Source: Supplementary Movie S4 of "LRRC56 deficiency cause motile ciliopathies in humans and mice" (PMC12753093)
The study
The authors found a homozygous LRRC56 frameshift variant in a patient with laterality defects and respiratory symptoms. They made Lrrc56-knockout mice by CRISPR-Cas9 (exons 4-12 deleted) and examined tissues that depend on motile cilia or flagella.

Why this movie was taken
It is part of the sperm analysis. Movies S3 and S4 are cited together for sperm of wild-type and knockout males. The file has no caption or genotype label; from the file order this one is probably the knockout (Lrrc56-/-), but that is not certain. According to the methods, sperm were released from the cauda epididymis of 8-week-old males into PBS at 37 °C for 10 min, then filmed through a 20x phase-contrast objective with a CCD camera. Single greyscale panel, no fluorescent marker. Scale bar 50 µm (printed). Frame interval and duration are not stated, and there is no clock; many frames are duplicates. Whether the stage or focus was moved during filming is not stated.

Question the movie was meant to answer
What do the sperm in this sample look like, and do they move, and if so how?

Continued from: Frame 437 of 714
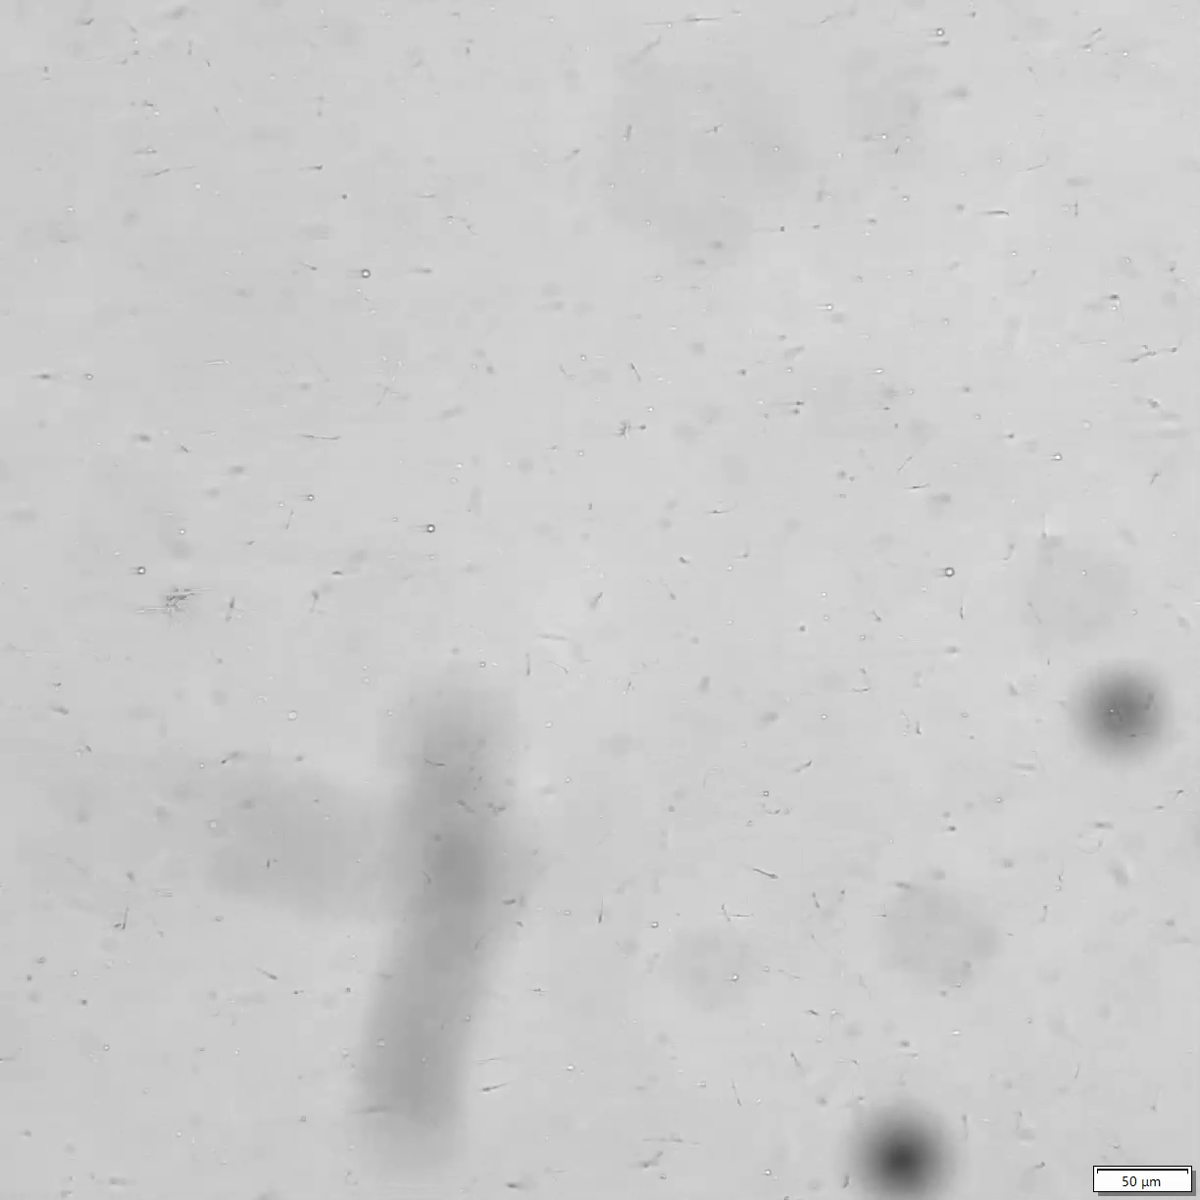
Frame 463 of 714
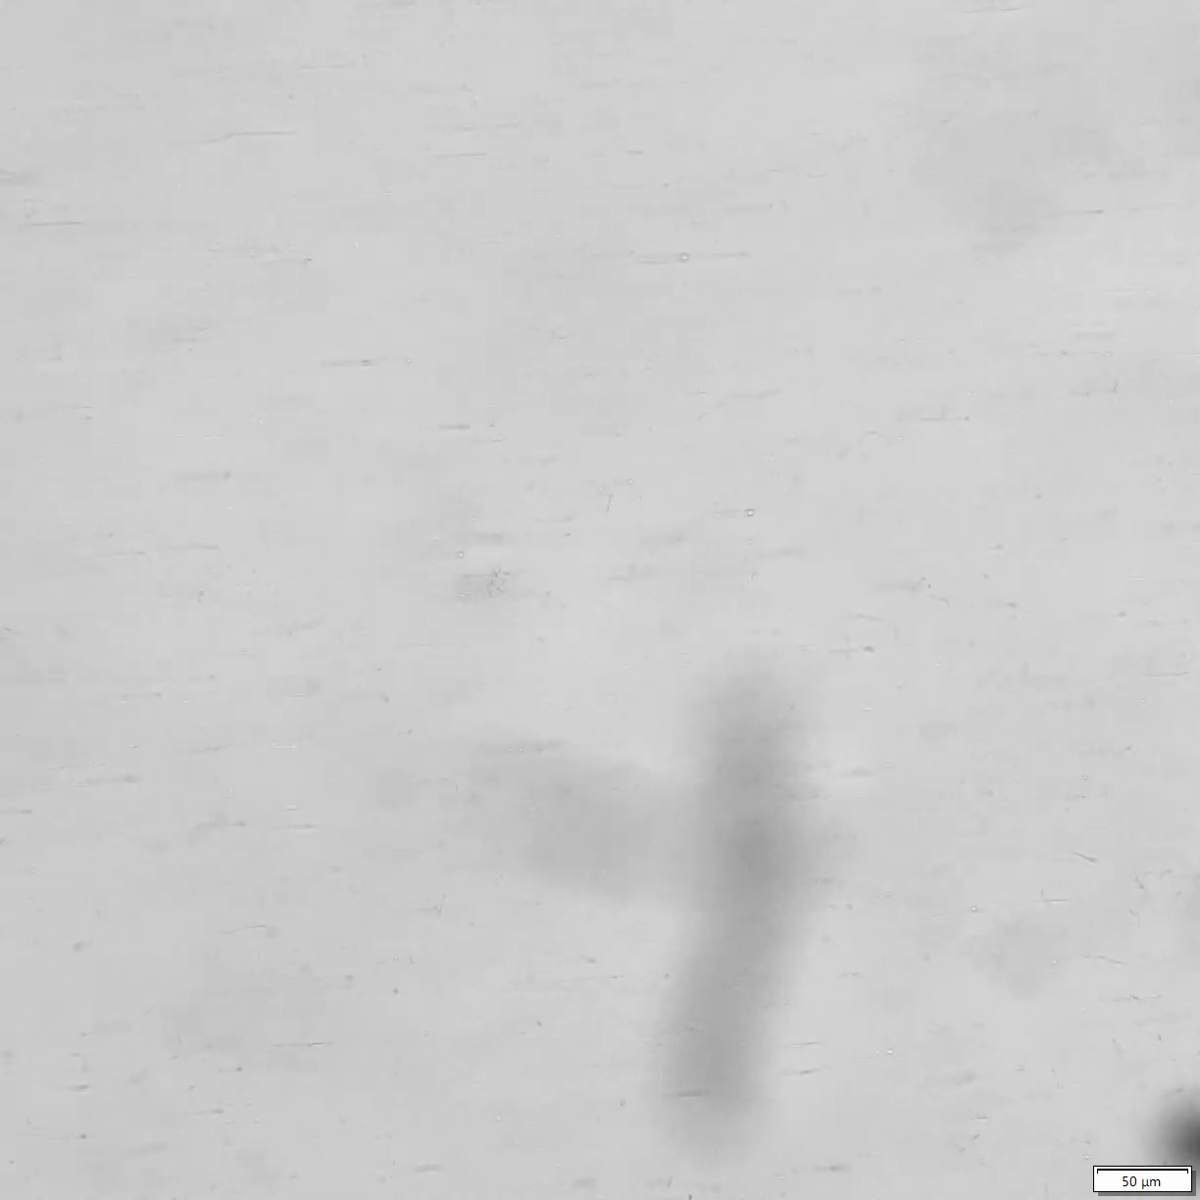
Many of these sperm stay still during the rest, but several flex their flagella vigorously. An obliquely lying sperm beside the elongated shadow holds its angle among fixed round bodies. Not far from the shadow's upper end, another sperm repeatedly reshapes, straight, hooked, blurred and folded, then slanted, while an arched neighbour beside a round body keeps its curve. At the shadow's margin, a dark cell puts out a tail that curls round it into a ring, first on one side and then the other. A bend that swaps sides is what alternating dynein activity on opposite doublets produces, and a rigid cell rolling through focus would not be expected to do it. Both cells stay in place, so they are probably tethered. About 15-18% of some 80-100 distinct cells lost their pose, against 11-12% of the few bright bodies, so the count is weaker than these examples.

The stage then carries everything about 150-160 µm. The oblique sperm keeps its angle and its spacing from two ring-like bodies, and an L-shaped neighbour stays below it, as still cells would. The small tuft moves along without unravelling. Smear hides most other cells, so their beating cannot be judged and their faintness is not loss.

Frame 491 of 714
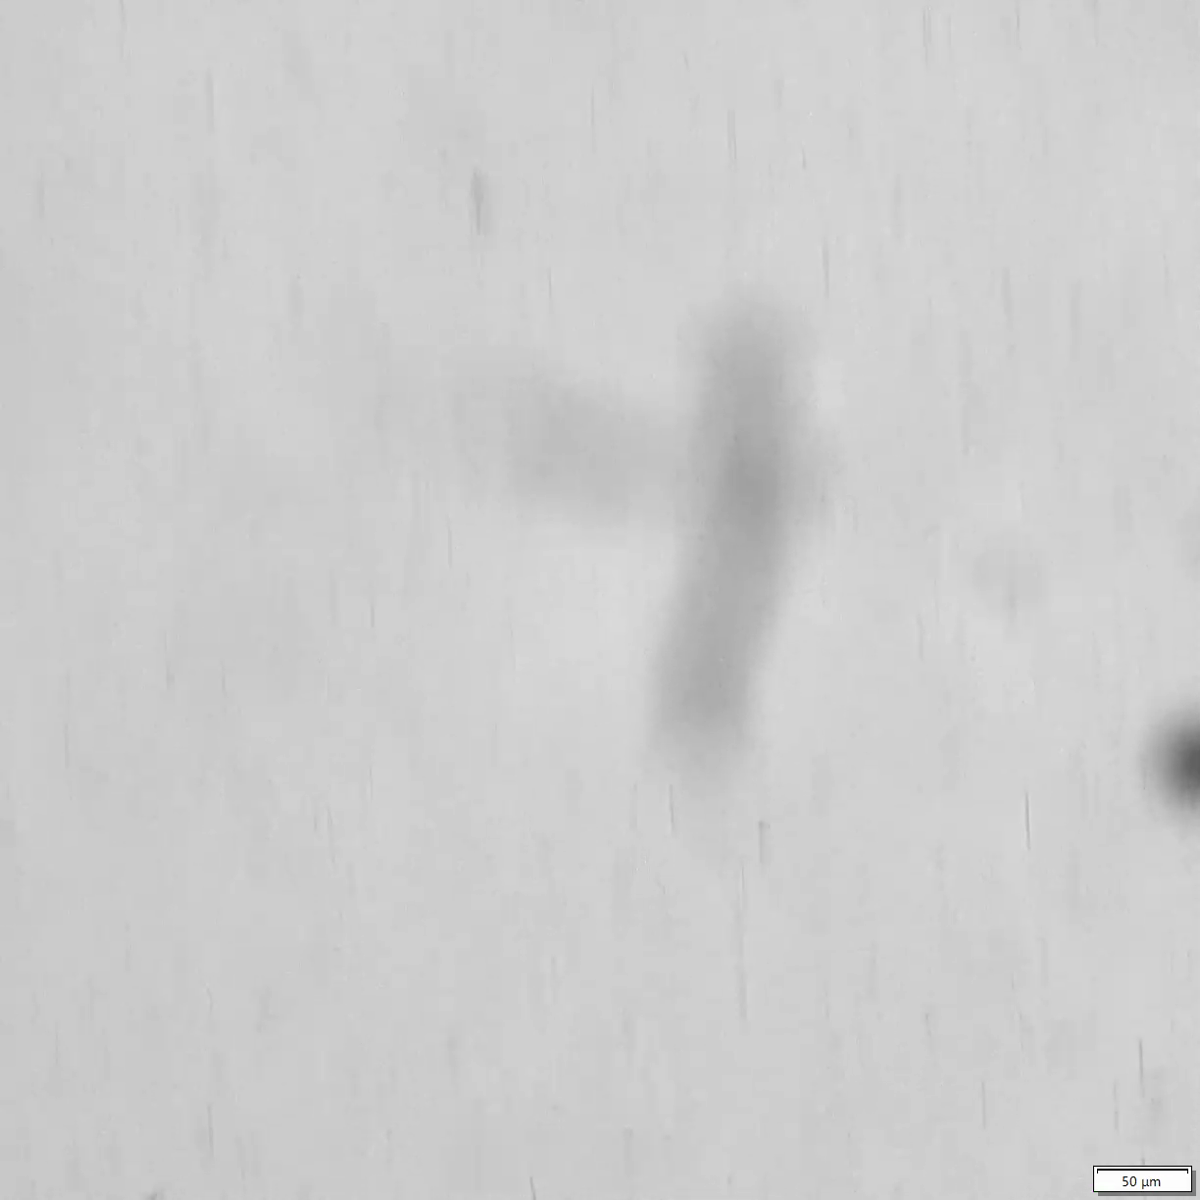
Many of these sperm hold still while the field rests, but some beat and one advances. To the right of the elongated shadow, a slanted sperm, an angular pair just below it and the round bodies around them keep their place and angle, and a small curved cell seen across the shadow keeps its bend. Near these fixed neighbours, a slender sperm moves on by about 16 µm in 12 frames, its outline changing from faint to curved to straight to curved again, as a beating cell swimming through the focal plane would. A blurred sperm beyond it also turns between views. In all, 14-18% of about 90 distinct cells lost their pose, against 4-8% of the small bright bodies, so the movement is not drift.

The tuft keeps a compact core, probably of stuck sperm. One cell stretches out from it with its head free and its tail running into the tuft, and stays straight; on the other side, fine projections appear, shift and fade between views. Some flagella at its edge may therefore be alive, without pulling it apart.

The stage then carries everything about 190 µm along a new axis, and the smear hides any beating.

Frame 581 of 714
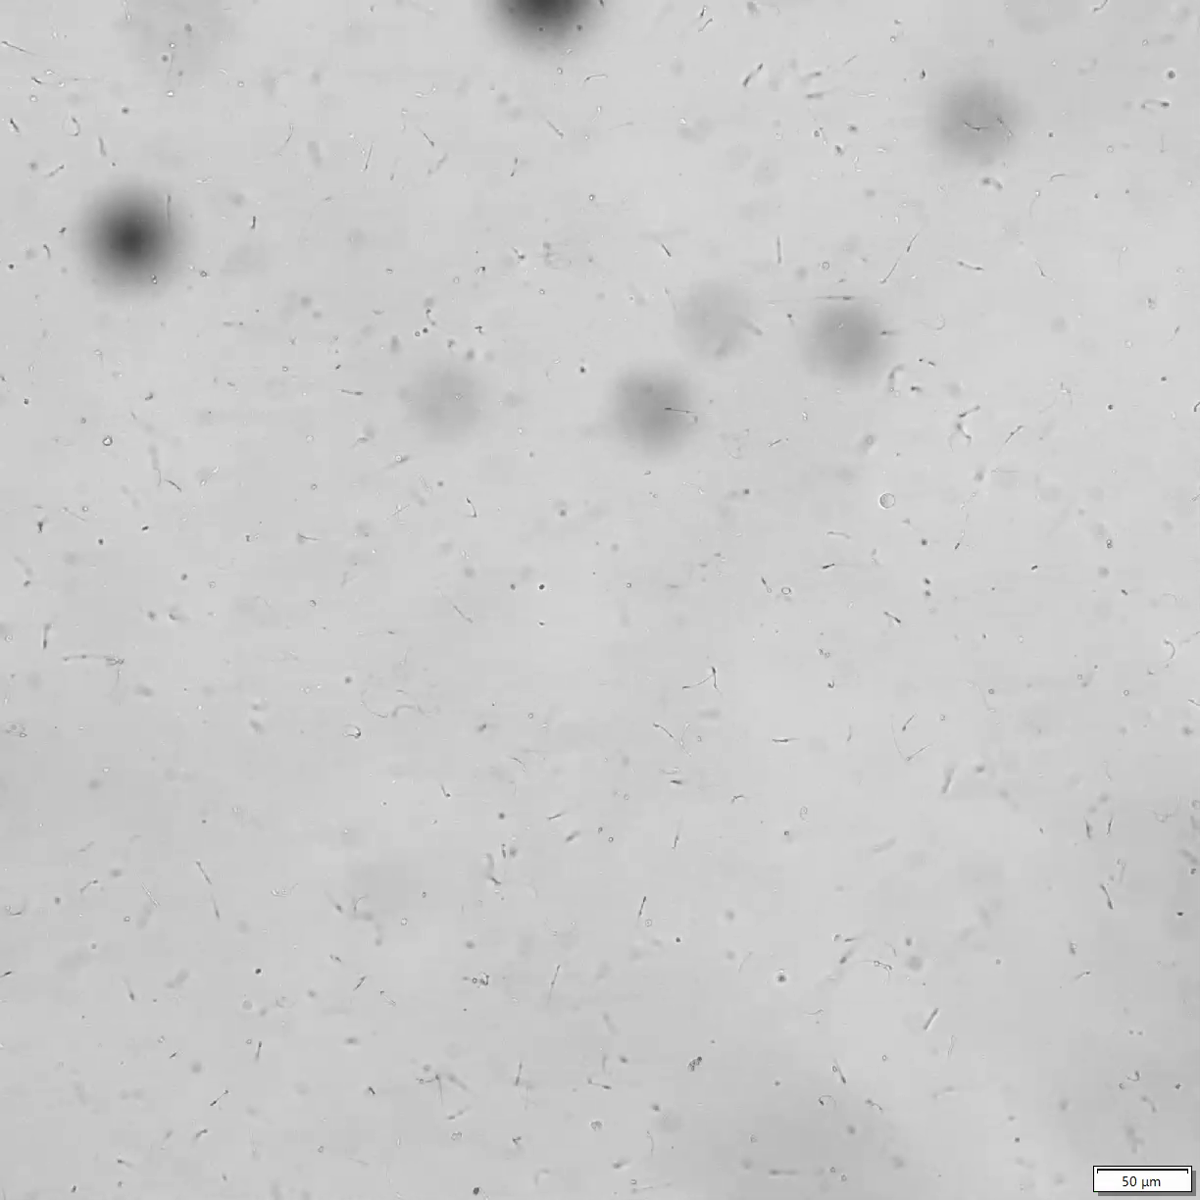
Active and still sperm lie side by side here, and the active share is easy to see in the rests. The stage carried the population about 300 µm along one axis and then roughly 550 µm along another. Through the final sweep of about 340 µm, three slanted sperm near the darkest round shadow kept almost the same angle and spacing from a ring-like body and from a cluster of small round bodies, so these cells are probably immotile or attached.

During a 14-frame rest between the sweeps, about a quarter of some 100-114 distinct cells lost their pose. In one spot an out-of-focus sperm head glides about 14 µm while fine tails flick through the focal plane around it, changing from looped to slanted to upright, and three dark bodies close by do not move. Dynein-driven bending is therefore common in this region. Attachment, lost ATP or death could each explain the still cells. The tuft also moved without unravelling while it remained in view.

Now at rest, a faint line spanning roughly 75 µm joins dark segments to the right of the shadows. If it is one cell, at least some tails are longer than they look; two aligned cells remain possible.

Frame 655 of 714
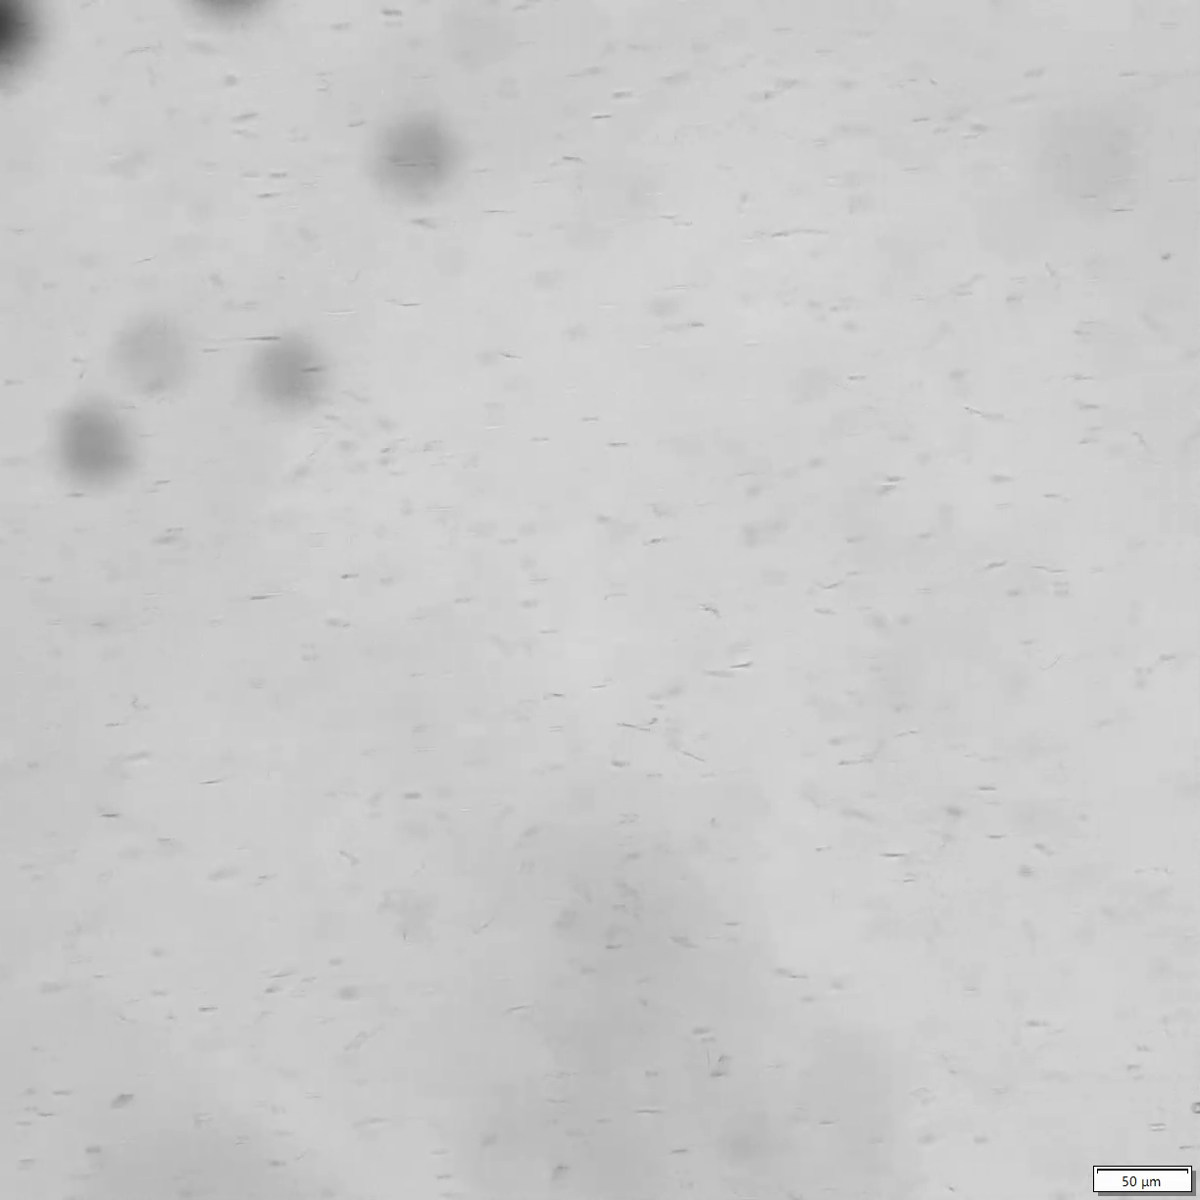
Many of these sperm keep moving through both rests, while others hold still beside them. In each rest, lasting about 18-24 frames, 25-34% of some 80-113 distinct cells lost their pose or place; there are few bright bodies here for comparison, but most dark ring-like bodies do not shift. Near a trio of round bodies, slender sperm come sharply into focus, sweep past and are gone within a few frames, one bends and straightens beside a blurred neighbour, and another arrives with a dark head and a fine tail. Coming and going this fast past fixed neighbours fits swimming through the focal plane, driven by working axonemes.

A slanted, an upright and a horizontal sperm above the paler shadows, in contrast, keep their angles and spacing through a shift of roughly 150 µm, so these tails probably carry no wave, through lost ATP, death or adhesion.

A second shift has now carried the population to about 290 µm in total, and smear hides any beating.

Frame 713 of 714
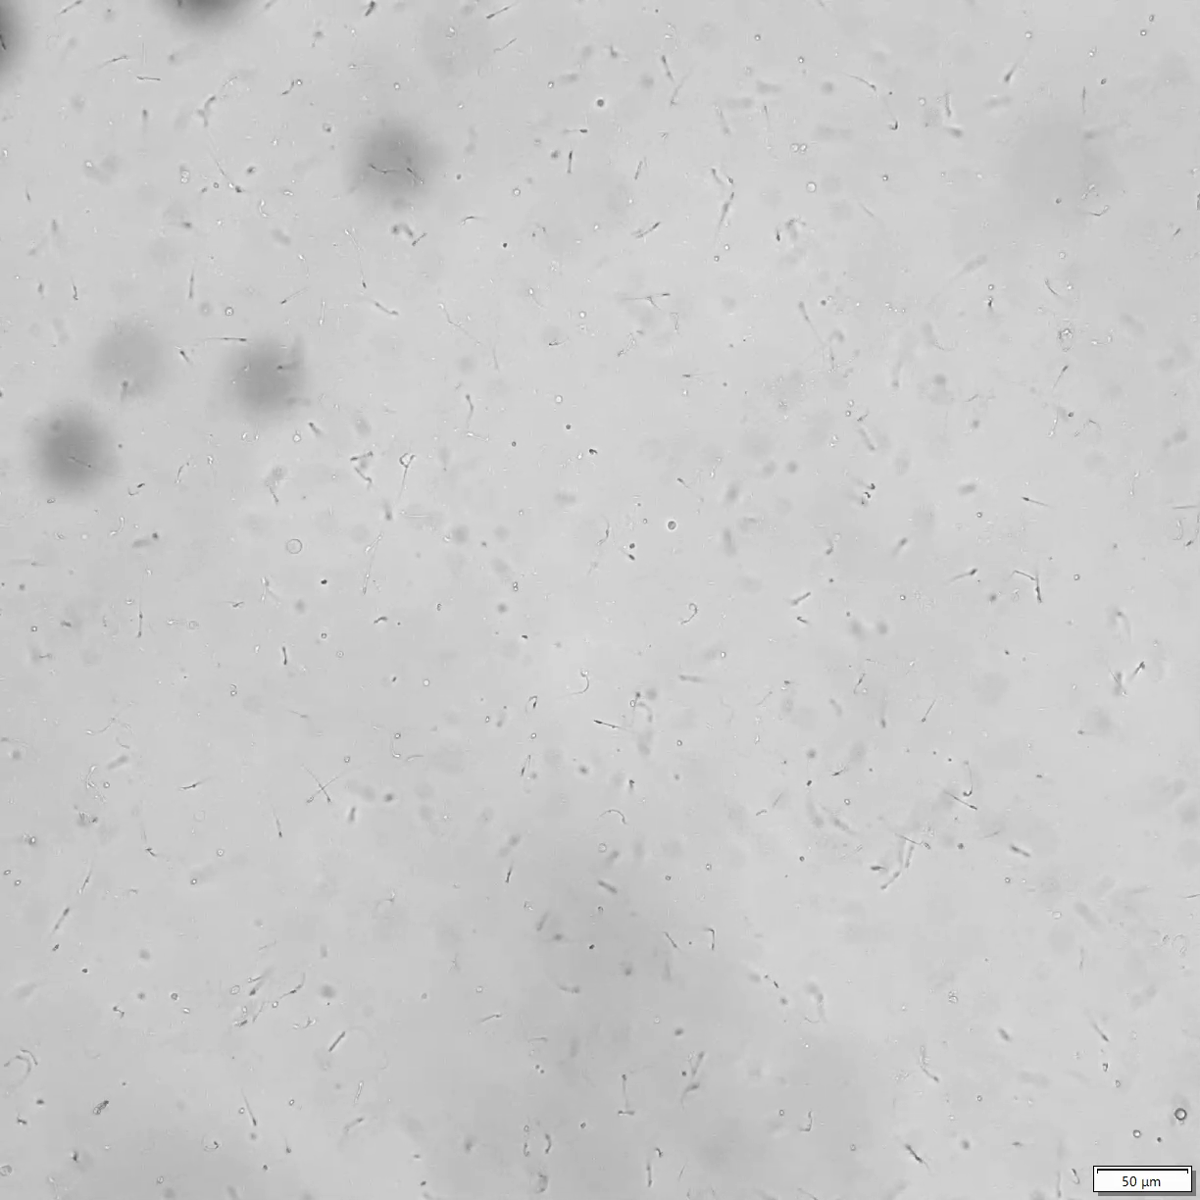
A large share of these sperm move through the movie's last and longest rest, and some swim. Over 50 frames, about 40% of some 110 distinct cells lose their pose or place. One out-of-focus sperm advances in a nearly straight line for about 75 µm in some 40 frames, passing a blurred patch on the way, while the round bodies and a dark slanted cell along its path stay fixed. Several others trace shorter, winding paths. This is propulsion by flagellar waves, since flow would have carried the neighbours too.

Other live cells stay where they are. Below and to the right of the shadows, a forked pair repeatedly changes outline among fixed round bodies, and its neighbour goes from branched to slanted to looped, as tethered flagella do.

The still cells are just as clear. After the stage settles by about 10 µm, the bent cell across the upper shadow, the slanted one across the darkest shadow and the horizontal one between the paler two keep their place, angle and shape to the end, so their axonemes probably propagate no bends, or the cells are stuck.

The mix fits a motile sample with an immotile or attached fraction, not general paralysis. Together with the still, sparse, coiled-tailed sperm of movie S3, it suggests that this is the wild-type sample, although no label confirms it.

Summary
A mouse sperm swims when dynein arms, using ATP, slide the axoneme's doublets and send bends down its flagellum. Outer arms, whose assembly LRRC56 supports in other organisms [PMC11321045], mainly set beat frequency and power. Times are frame numbers, because no clock is given.

In this movie many cauda sperm are motile. In the two longest rests (frames 1-41 and 663-713), about 40% of the distinct cells lost their pose or place, while most small bright bodies stayed fixed. Shorter rests gave about 7-34%, which undercounts faint and slow cells. Some sperm swam, one for about 37 µm in 26 frames (1-27) and another for about 75 µm in some 40 frames (663-707). Others cycled through straight, S-shaped, hooked and arched forms in place (171-185, 439-453), probably while tethered.

Other cells kept their place and bend at rest and their spacing from neighbours through stage shifts (149-181, 359-389, 563-597), so they were immotile, dead or stuck. Smear hid beating during the shifts.

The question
The movie answers this largely. The sperm are dense and dispersed, with dark heads and mostly straight or gently curved visible tails (frames 1, 185, 381, 713). Many move: some swim forward, others beat in place, and a large fraction stays still.

The background guessed that this is the knockout. The evidence points the other way. Movie S3 has only about 15-20 distinct sperm-like cells per field, against about 100 here; many have coiled, kinked or stubby tails, and none of 16 followed changed over 40 file frames. An independent Lrrc56 knockout had about 30% of normal sperm counts, with coiled, short and bent tails [PMC11832119]. S3 is therefore probably the knockout and this movie the wild type, though no label confirms it. Beat frequency, speed and true percentage motile cannot be read.

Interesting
First, still and swimming sperm lie side by side (frames 1-41, 663-713). PBS lacks energy substrates, and mouse sperm in nutrient-free medium lose motility while staying viable [PMC10466171]; death or adhesion could also explain the still cells. Confidence in the mixture is high, in the cause low. Viability staining and adding glucose, pyruvate and bicarbonate would test this.

Second, the sharply dark part of most cells spans only about 9-19 µm, against the normal 120 µm or so, yet some of these cells swim and a faint line of about 75 µm appears at frame 581. The principal pieces are probably present but too faint. Confidence is moderate. Acetylated-tubulin and AKAP4 staining would measure them, here and in the S3 sample.

Third, some sperm are held in aggregates, with heads and tails projecting from still cores (203-237), and a compact tuft changes at its edge (467-479). Agglutination or epididymal material may trap live cells. Confidence is moderate for stuck sperm and low for the cause. Live/dead staining and dilution or gentle washing would test this.

